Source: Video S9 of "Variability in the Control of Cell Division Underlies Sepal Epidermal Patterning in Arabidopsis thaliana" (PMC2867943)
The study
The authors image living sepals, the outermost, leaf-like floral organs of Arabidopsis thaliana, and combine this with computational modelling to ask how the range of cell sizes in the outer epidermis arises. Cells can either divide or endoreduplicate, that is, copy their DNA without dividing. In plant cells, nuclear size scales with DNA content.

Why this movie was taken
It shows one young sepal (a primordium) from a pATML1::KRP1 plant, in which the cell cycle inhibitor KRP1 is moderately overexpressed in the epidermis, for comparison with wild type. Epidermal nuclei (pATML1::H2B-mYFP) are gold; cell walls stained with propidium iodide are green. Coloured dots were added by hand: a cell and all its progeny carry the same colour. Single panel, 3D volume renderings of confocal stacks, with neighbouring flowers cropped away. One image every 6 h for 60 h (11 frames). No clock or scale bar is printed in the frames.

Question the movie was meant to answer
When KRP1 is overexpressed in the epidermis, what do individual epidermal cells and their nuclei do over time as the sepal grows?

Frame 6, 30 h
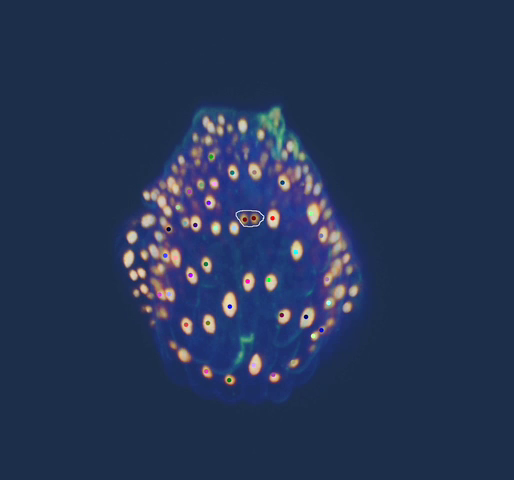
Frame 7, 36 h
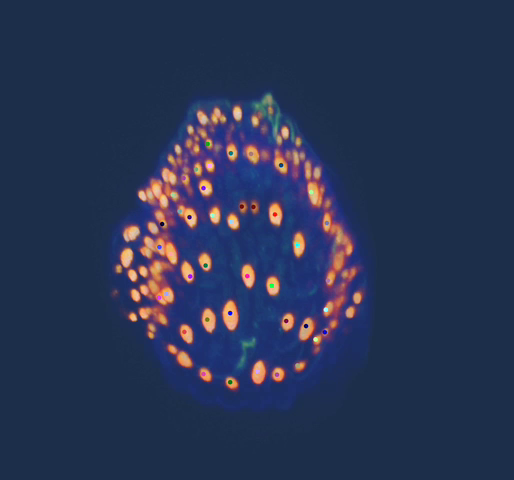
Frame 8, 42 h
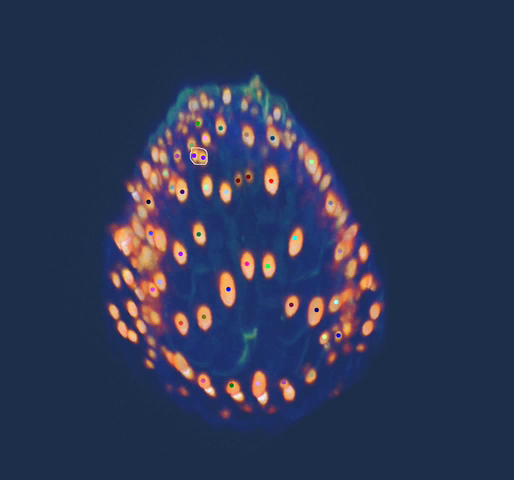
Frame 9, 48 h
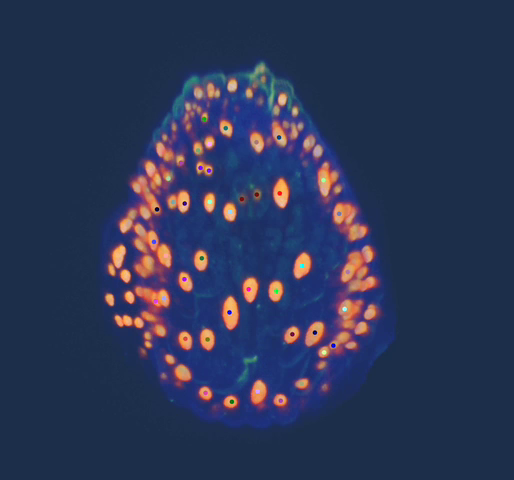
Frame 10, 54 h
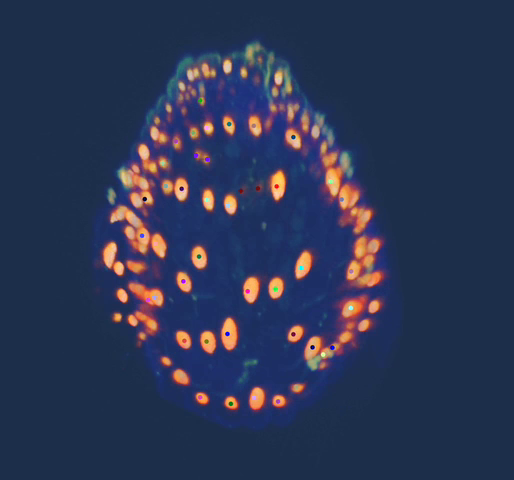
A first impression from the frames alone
The only two tracked divisions both end as guard-cell-like pairs, so KRP1 may spare the last stomatal division. Seen: no other followed lineage splits. Both that do give one roughly equal side-by-side pair, do not divide again, and lie in rounded outlines by 60 h; the older pair shows a lengthwise wall. Known: the symmetric guard mother cell division relies on CDKB1-type activity, and KRPs act mainly on CDKA complexes. Inference: the escape may depend on cell identity and the CDK used, rather than on chance or a weak promoter, since the mothers' reporter was as bright as that of comparable neighbours. Only two events and no resolved pore.

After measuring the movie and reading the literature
Only two followed cells divide, both becoming guard cells
In one sepal carrying extra cell-cycle inhibitor, 2 of about 43 followed cells divide and both make stomatal guard-cell pairs, as the authors themselves labelled; in two other sepals of the same kind, 8 of 14 dividing lineages divide again, so the inhibitor does not spare only the stomatal division.

What could not be tested comes first: there is no stomatal marker, no measure of KRP1 per cell, and no fate for every late division in the other movies. The test that could be run, whether division under KRP1 is confined to guard-cell formation, came out against the proposal.

In this KRP1 sepal, 2 of about 43 followed nuclei divide, one between 24 and 30 h and one between 36 and 42 h. Both give nuclei side by side across the sepal, and neither pair divides again. By 60 h one pair has a clear rounded outline; the other has only a faint oval, and no pore is visible. The observation is right, and the authors made the identification: Figure 5B marks both pairs as guard cells.

The daughters' reporter fades strongly, while four of five non-dividing cells keep theirs. Fading does not prove fate: the fifth also dims, as do small cells in the other KRP1 movies. The mothers were as bright as neighbours before dividing, but this reporter is a separate transgene and does not measure KRP1.

In the two other KRP1 movies I counted 11 and 15 outlined divisions by eye. Three of 8 and 5 of 6 dividing lineages divide again. Guard cells normally do not divide, so at least these earlier divisions were not the final stomatal one. Figure 5D likewise shows KRP1 cells with up to three rounds. With 8 of 16 dividing lineages overall dividing once, finding both of this sepal's lineages in that group has a chance of about 0.23, so the pattern needs no special cause. The mechanism is also weakened from outside: CDKA;1 activity is required for normal guard mother cell division.

The best account is ordinary. KRP1 makes more cells stop dividing early, and stomatal divisions come last, in cells that have not endoreduplicated, with stomata differentiating from the tip down. Here two upper cells finished that program. The sepal's stage and the cause are inferred.

One feature fits less simply. Neither cell shows a meristemoid division first, although it was followed for at least 24 or 36 h; in the two wild-type lineages of Figure S1, meristemoid divisions precede guard-cell divisions. These divisions may have preceded imaging, and KRP1 cell cycles are longer, with a tail to about 66 h. A relative resistance of the stomatal division to KRP1 remains possible but rests on two cells. I found no open paper testing it.

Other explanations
(1) KRP1 spares guard mother cell division because of the CDK used (about 5%). For: 2 of 2 in S9. Against: 8 of 14 dividing lineages in S10 and S11 divide again, so at least those earlier divisions were not guard mother cell divisions; CDKA;1 activity is required for normal guard mother cell division. A relative bias is not excluded. (2) Variation in KRP1 level between cells or sepals (about 12%). For: division frequency differs widely among the three movies. Against, weakly: mothers' H2B-mYFP was in the neighbours' range, but it is a separate transgene with a near-saturated display and does not report KRP1. (3) Pavement daughters, not guard cells (about 3%). For: no pore or marker, and the dark red outline is faint. Against: authors' labels and the purple pair's rounded outline.

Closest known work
Nearest: PMC2867943 (opened): the same two pairs, labelled guard cells; only the CDK-based sparing idea is extra, and it is not supported. PMC4036514 (abstract and passages read): CDKA;1 activity is required for normal guard mother cell division; no KRP1 test in the passages read. PMC3830495 (search abstract only): CDKB1 function is required for the symmetric division. PMC5118908 (passages): LGO overexpression covers sepals with giant cells; LGOoe atml1-3 sepals have very few stomata, with fewer cells left to enter the stomatal path offered as one reason; different inhibitor and background. PMC10881030 (passages): KRP4 discussed as a size sensor; meristemoids and guard mother cells continue to divide. PMC12599956 (passages) and PMC13286351: nothing relevant to KRP1 and guard mother cells returned.

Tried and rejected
Could not be run: stomatal identity by marker, KRP1 level per cell, and fate of every late division in S10/S11; the reader's test with markers is therefore not done. Automated outline detection found only 1 of 2 outlines in S9, about 10 of 11 in S10 and 9 of 15 in S11, so the counts are by eye. Pore search in crops: nothing. Reporter fading as a guard-cell test: rejected, since one S10 daughter from a lengthwise division is dim at once and falls from 76 to 52, small S11 cells look dim, and one of five non-dividing S9 cells also dims. One picture in a check was blank. Searches for KRP1 and guard mother cells found no open paper. My first draft said five of six non-dividing cells kept their signal; the measured figure is four of five.

